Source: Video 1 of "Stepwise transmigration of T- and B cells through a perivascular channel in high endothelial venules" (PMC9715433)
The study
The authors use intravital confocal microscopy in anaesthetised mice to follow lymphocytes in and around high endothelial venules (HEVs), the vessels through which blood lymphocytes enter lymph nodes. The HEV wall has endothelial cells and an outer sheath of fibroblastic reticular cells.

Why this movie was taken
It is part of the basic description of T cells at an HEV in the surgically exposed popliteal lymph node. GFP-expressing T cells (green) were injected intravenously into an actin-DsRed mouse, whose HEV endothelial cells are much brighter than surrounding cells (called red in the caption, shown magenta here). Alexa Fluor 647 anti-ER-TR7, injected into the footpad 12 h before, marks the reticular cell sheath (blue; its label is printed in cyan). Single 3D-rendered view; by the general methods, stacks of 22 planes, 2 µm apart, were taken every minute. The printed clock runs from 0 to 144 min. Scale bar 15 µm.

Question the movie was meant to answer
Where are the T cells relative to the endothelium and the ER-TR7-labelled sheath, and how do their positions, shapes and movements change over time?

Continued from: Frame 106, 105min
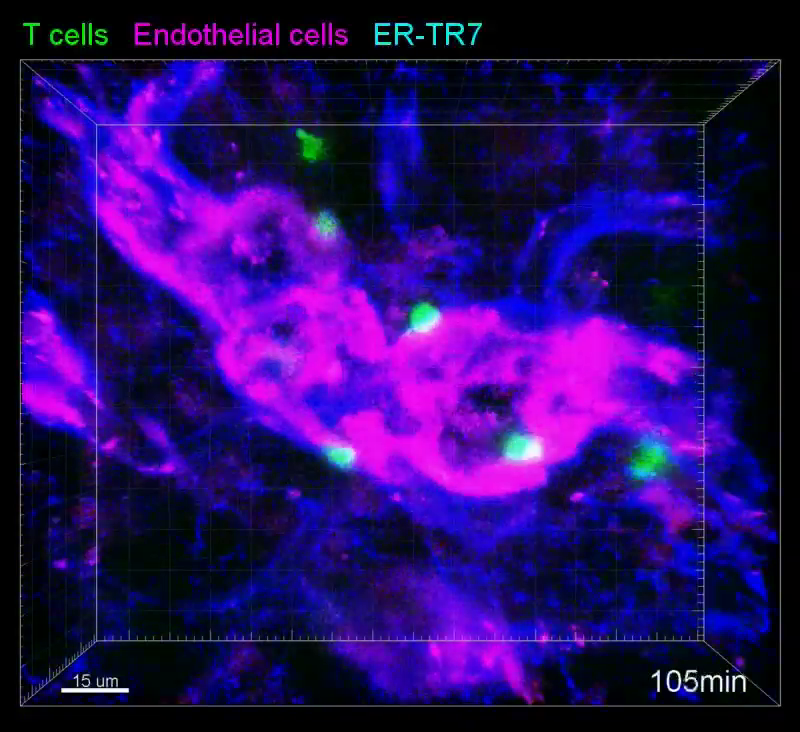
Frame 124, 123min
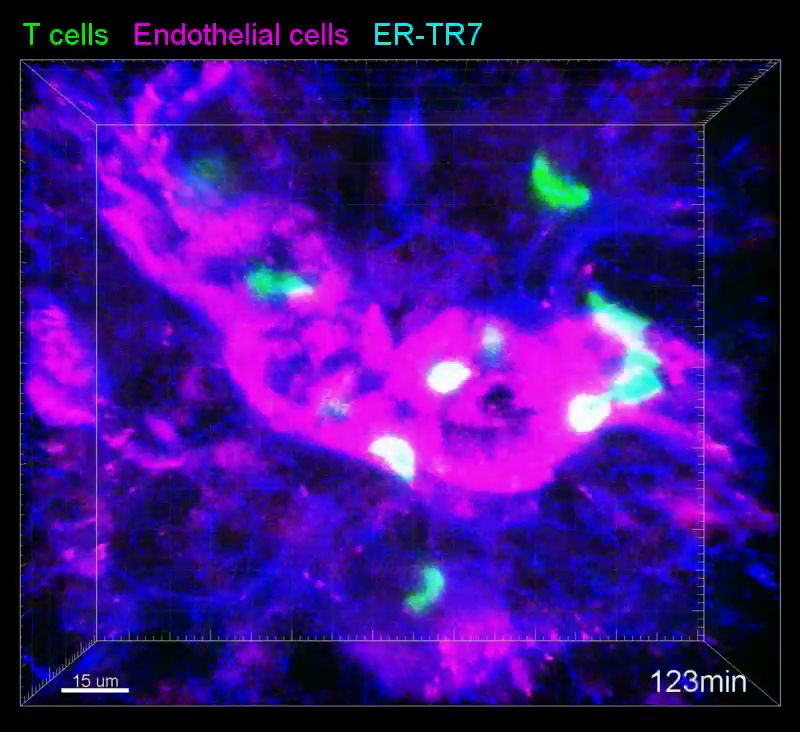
T cells are now loading into the HEV wall faster than they leave it: the thick body and tapering end hold one GFP-positive cell at 105 min but at least five by 123. Many arrive by crawling within the wall. One follows the lower wall from upstream, then through the waist at about 5–6 µm/min between 114 and 120, before slowing. Another appears at the waist at 113 and runs along the thick body's lower wall to the tapering end by 121, at about 4–8 µm/min. Two more appear together at 112 on the inner wall near the tapering end, close to where a cell lodged at 106–109.

The arrivals crowd into a GFP-positive chain of probably three bodies at 123, its outermost tip free of DsRed. Such crowding fits a shared exit route, or the endothelial pockets that often hold several lymphocytes (PMC6581778), although a focus shift could expose deeper cells.

The waist cell clears the sheath by 106, lingers beside it until 117, then covers about 17 µm by 120: a pause, not retention. The cleft cell also leaves, running along the outer upstream wall from 108. Below the tapering end, a parenchymal cell, dim before 109, turns and returns to the vessel by 115, meeting the ER-TR7 border.

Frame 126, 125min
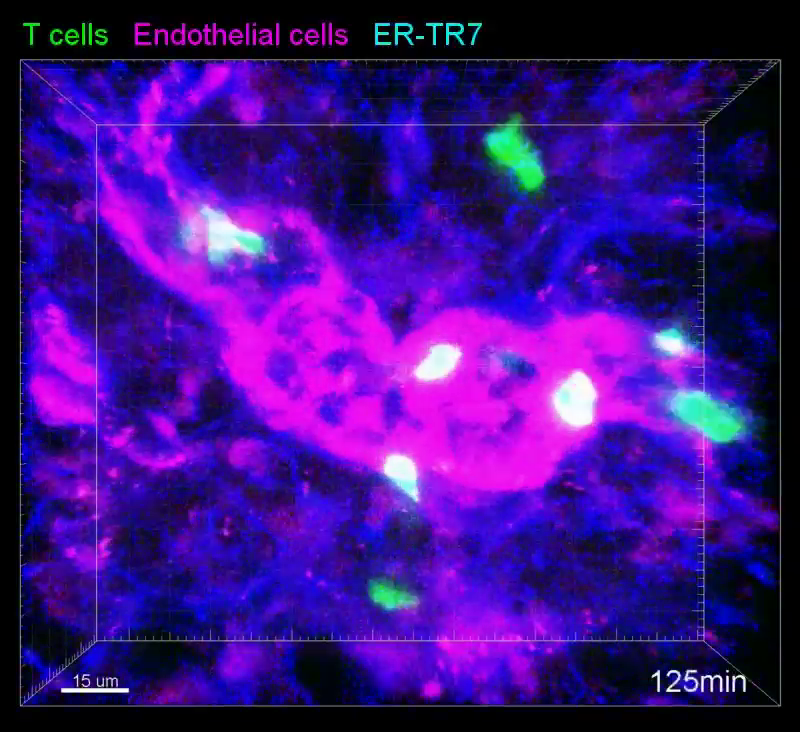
The T cell crowd at the tapering end now disperses outward, supporting a shared exit route. Two outer bodies of the chain separate into parallel, elongated cells by 124 min. The lower then advances roughly 14 µm in one minute and loses most DsRed overlap, as if released from a tight wall. The other rounds up outside the thick body, while the innermost stays anchored in DsRed-bright endothelium.

At the waist, another cell moves only 3–4 µm, but its tip now pokes past the lower wall, probably probing the sheath where an earlier cell crossed.

Upstream, a T cell leaves the lumen-like space, branches at 124 min, then overlaps endothelium with a process pointing back inward. It is probably engaging the wall, although a hazy, perhaps deeper cell approaches the same spot and may overlap it.

In the parenchyma, the upper cell rounds up, then stretches away from the HEV, speeding from about 5 to 8 µm/min, consistent with amoeboid cycles of contraction and protrusion.

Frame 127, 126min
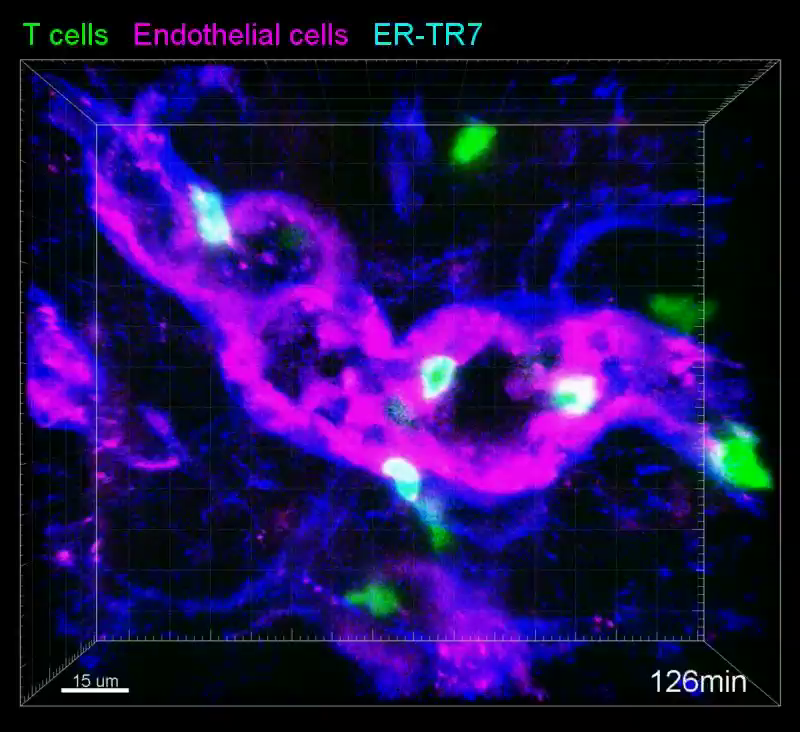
T cells that crowded the tapering end are now clearing the sheath. The lower one advances about 12 µm further, its broad front free of DsRed and ER-TR7 while its narrow rear still overlaps both, as expected if the uropod leaves last. Its neighbour shifts about 7 µm outward and now lies beyond the ER-TR7 border. The innermost cell barely moves, so it is probably still lodged in endothelium.

At the waist, GFP now reaches about 13 µm beyond the probing cell, its far end free of ER-TR7. The wall cell keeps its size and compact shape and the outer part is hazier, so a second T cell just outside the wall is more likely than a long process, although one thread through the sheath could look alike.

Upstream, the inward process is gone and the cell lies along the wall, consistent with firmer engagement. The upper parenchymal cell rounds up yet covers about 10 µm.

The lumen-like spaces reopen as ER-TR7 background falls everywhere, so lost overlap alone is weak evidence of exit; the displacements are stronger.

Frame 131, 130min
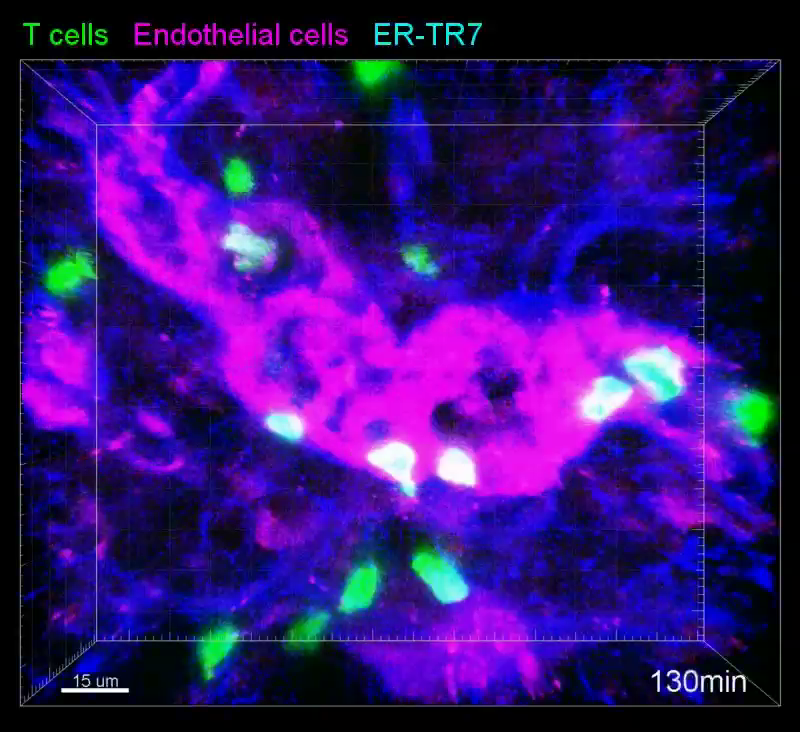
T cells are now leaving at several points along the HEV, most clearly upstream. There, the cell that had engaged the wall pushes a tip outside at 127 min, is compact outside by 128 and stands free of DsRed and ER-TR7 by 130, a crossing of about two minutes. A second cell crosses the lumen-like space at roughly 4–5 µm/min and overlaps endothelium near the vacated site, perhaps a follower.

At the waist, a separate T cell stands about 15 µm outside by 127, while the wall cell keeps only a short tip and barely moves through 130, consistent with the sheath as checkpoint. A luminal-side cell crawls down to lodge beside it, and several others spread into the parenchyma below.

At the tapering end, the anchored cell finally shifts, while GFP-positive cells near the outer side gather over endothelium, suggesting some backtracking. DsRed and ER-TR7 rise everywhere at 130, so that overlap cannot prove re-entry.

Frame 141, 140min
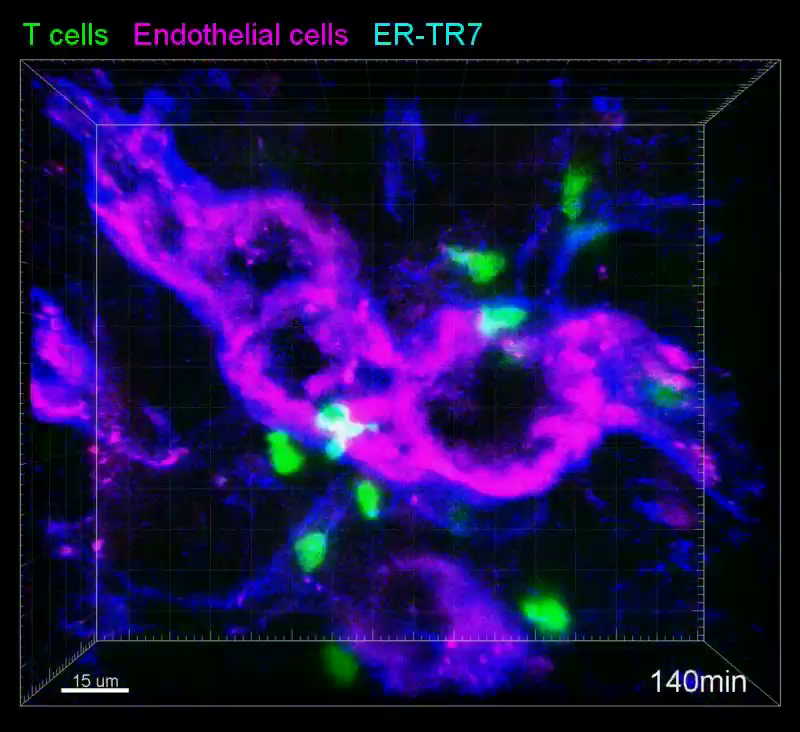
T cells at the waist show that probing the sheath need not end in exit, even while neighbours get through. By 133 min the luminal-side cell has probably overtaken its stalled neighbour: a round knob shows at the ER-TR7 border at 132, then its body leaves the wall and GFP stands outside, drifting slowly. The stalled cell keeps a tip toward the sheath until 137, then pulls it in, rounds up and shifts inward and upstream, an apparent abandoned crossing. A second wall cell stretches along the border at 139, its outer end poking past, and by 140 a compact T cell lies outside nearby, probably that one.

In the thick body, a round, DsRed-poor cell appears in the lumen-like space at 135, extends a process over endothelium at 136, lies in the upper wall at 137–138, and by 139–140 sits at the ER-TR7 border with little DsRed overlap. This fits crossing of the endothelium in about four minutes, although other cells pass close by.

Outside cells also turn inward. One descends to the upper wall, overlaps endothelium at 133–135 and is outside again by 136: brief re-entry, or passage over the wall. Another travels along the upstream wall at about 9 µm/min, probably on its outer side.

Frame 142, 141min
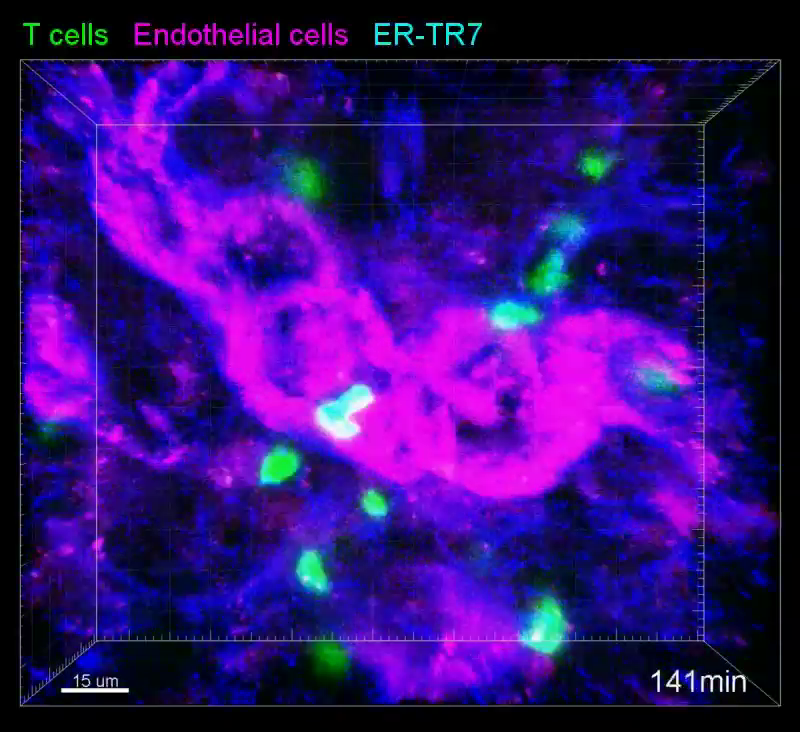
T cells in the wall stay put this minute while a parenchymal one may sprint. At the upper wall of the thick body, the protruding T cell shifts only about 3 µm and lies lengthwise along the ER-TR7 border, and the faint GFP on its luminal side is gone. It has probably drawn its rear out of the endothelium and paused at the sheath, although DsRed now fills the lumen-like space and could mask a remnant.

At the waist, the GFP left in the wall forms a V, with one arm reaching inward along the endothelium and no tip beyond the sheath, while the T cell just outside barely moves. The V is probably the retreating cell alone, with two arms. This fits the abandoned crossing, with crawling inside the wall instead.

Above the vessel, a cell with a trailing tail disappears and another appears about 16 µm ahead in its direction of polarity. That is a plausible burst for a T cell, but the same focus shift could have swapped cells. Below, one cell advances about 5 µm beside an ER-TR7 fibre, while its neighbours move only 2–3 µm.

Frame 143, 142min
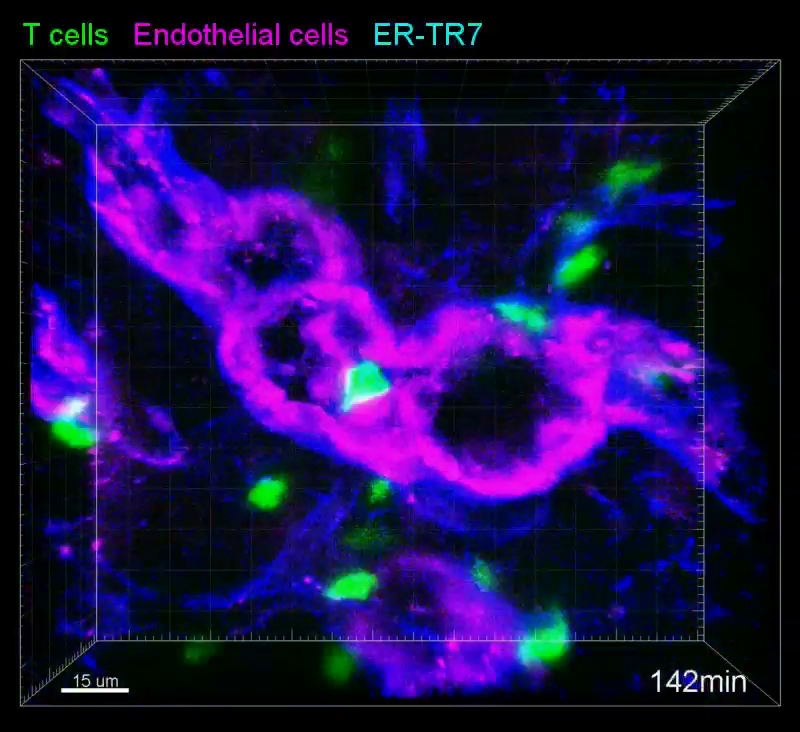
The T cell at the waist moves deeper into the vessel wall instead of retrying the sheath. Its V collapses into one wedge about 7 µm farther inward, with a narrow tip trailing toward the lower wall and DsRed overlap mainly along its edges. This fits crawling between endothelial cells with the rear drawn in last, and strengthens the abandoned-crossing reading; the wedge is now the size of a single cell, though overlap cannot be excluded.

The upper-wall T cell shifts only about 3 µm but thins along the ER-TR7 border and loses most DsRed overlap. The lumen-like space has reopened and shows no GFP beneath it, so a masked remnant is less likely: it is probably through the endothelium and held at the sheath.

Outside, T cells cover about 6–10 µm: two beyond the upper wall, one leaving the lower wall and one nearing the lower vessel. Another GFP-positive cell now straddles the separate side vessel's edge, but background falls everywhere, so a focus shift may have revealed it.

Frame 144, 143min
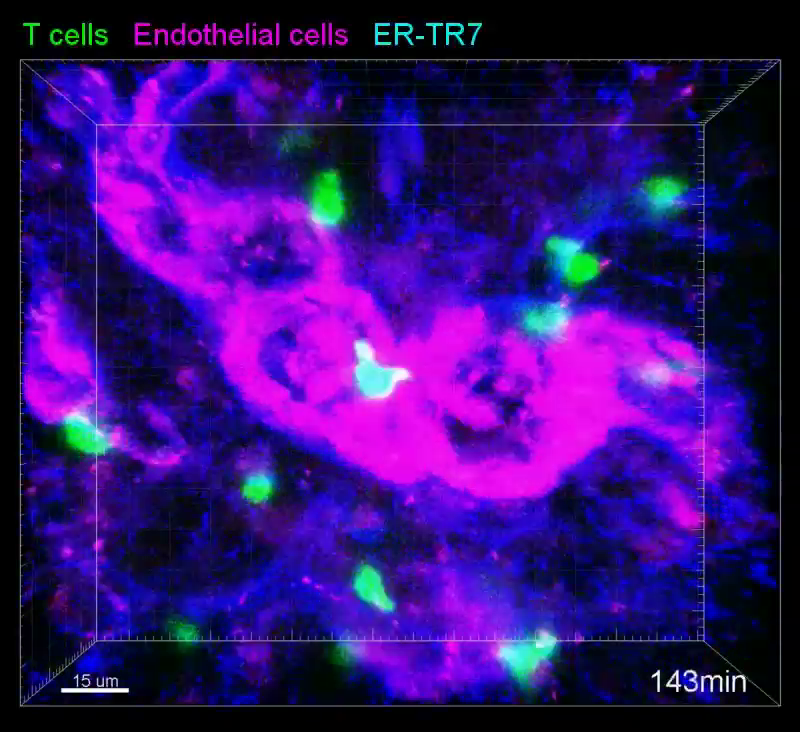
The waist T cell now appears to be testing new routes inside the endothelium. Its narrow tip toward the lower wall is gone, its body moves only about 3 µm, and two short processes appear, one reaching inward and one toward the thick body. This probably reflects uropod retraction followed by competing protrusions between endothelial cells. The inward reach continues its retreat from the sheath, although two overlapping cells remain possible.

At the separate side vessel, the straddling T cell has probably pulled out its rear: the DsRed-overlapping part disappears, and one elongated cell lies just outside. Because DsRed rises everywhere this minute, that loss is not simple dimming.

The upper-wall T cell changes from thin to compact and shifts about 5–6 µm along the ER-TR7 border, so it is probably crawling beneath the sheath rather than fixed there.

Beyond it, one parenchymal cell covers about 9 µm while another rounds up as a neighbour reaches it. A GFP-positive cell now touches the upstream wall from outside, but a focus shift may have revealed it.

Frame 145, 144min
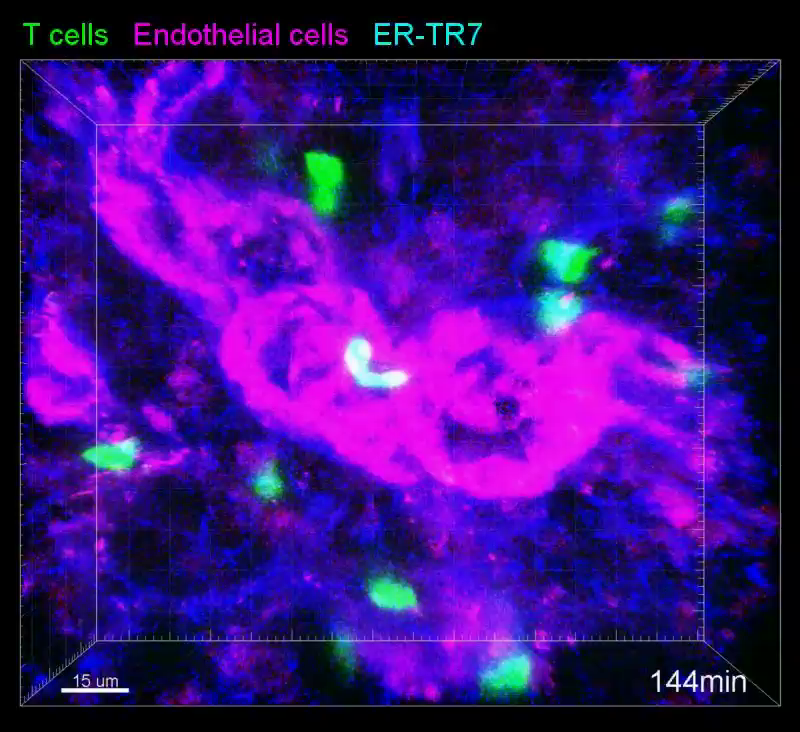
The waist T cell appears to have chosen the inward route. Its mass shifts about 6 µm into the inward process, which is now a rounded lobe, while the process toward the thick body persists as a thin, bent arm still within DsRed-bright endothelium. One protrusion probably won and the cell is flowing around an obstacle, perhaps an endothelial cell, with the arm as its rear. Two touching cells could look the same. Either way, it ends the movie in the wall, farther from the sheath it earlier probed.

The T cell touching the upstream wall pulls away, stretching to about 14 µm with its narrower end toward the vessel and losing DsRed overlap. This could be a brief contact from outside or the end of an exit. At the side vessel, the freed cell moves about 7 µm toward a thin DsRed-positive branch, so it remains perivascular.

The upper-wall cell shifts about 4 µm and extends outward toward the parenchymal pair, but its inner part still meets the ER-TR7 border, so sheath crossing is unproven.

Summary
The HEV delivers blood T cells to the lymph node through two layers, the endothelium and the ER-TR7-labelled reticular sheath. One GFP-positive T cell was evident at 0 min. By 9 min several crawled along the wall, and by 25 min three had apparently passed beyond it. Crossing was stepwise: cells paused in or beneath the endothelium for minutes, then often emerged within one to three minutes, elongated or two-lobed, with the rear last (46–50, 66–71, 126–130 min). At 102–104 min the endothelial step was quick; the cell paused at the sheath and cleared it by 106. Some cells could be followed from the lumen-like space into the wall (70–73, 94–102, 135–140 min). T cells gathered in the wall around 28 and 123 min, and the later group dispersed outward at 124–126. Outside, some lingered beside the vessel, while others migrated in a stop-and-go manner, averaging about 10 µm/min over the longest track, and sometimes turned back. At 144 min most visible T cells lay outside, but one remained in the waist endothelium after probably abandoning an exit at 137.

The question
The movie answers largely. T cells occupy the lumen-facing side, the endothelium, the endothelium–sheath border and the parenchyma, with several positions filled at once (55, 130 min). They elongate along the border (46, 104 min), deform while crossing (68, 103, 127 min) and move faster once free. Sequential passage is best supported at 102–106 and 126–130 min, where displacement and changing overlap agree. Movement is not strictly outward (52–54, 95–99, 137–144 min). A single projected view cannot place every cell in depth, and focus shifts leave some identities uncertain. Orthogonal sections in companion movies, which match this recording's clock and geometry, support the depth reading at two sites: entry into endothelium near the tapering end (34–37, 66–69, 104–107 min) and sheath crossing at the waist (56–57, 103–106, 138–140 min).

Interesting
1. T cells repeatedly leave at the same places: the waist's lower wall (57, 104–106, 139–140 min), a second point about 13–15 µm along that wall (20–22, 67–70, 132–133 min), the tapering-end border (47–50, 84–86, 100–102 min) and the cleft (63–64, 92–97 min). Yet a cell touching one that had just left at 86 min exited through the opposite wall by 89. Permissive sheath gaps or local chemokine could explain this. Confidence is moderate to high that sites recur, low for the cause. Test by comparing 3D exit positions with randomised ones, then staining the sites for CCL21 and imaging the sheath by electron microscopy.

2. A waist T cell withdraws its tip from the sheath at 137 min and moves inward through the endothelium by 144, while a neighbour exits at 139–140, so probing may be reversible even beside a usable route. Confidence is moderate, because the cells briefly overlap. Test with mixed-colour T cells and faster stacks, and compare retreat rates after CCR7 or S1P-receptor blockade.

3. Some T cells return to the HEV after exit (50–54 min), one appears to re-enter its wall step by step (95–99 min), and another overlaps the upper wall from outside and leaves again (133–136 min). Perivascular reticular cells may attract or guide them. Confidence is moderate for return, low to moderate for re-entry. Test by photoconverting cells just outside and tracking them in 3D with a lumen dye.

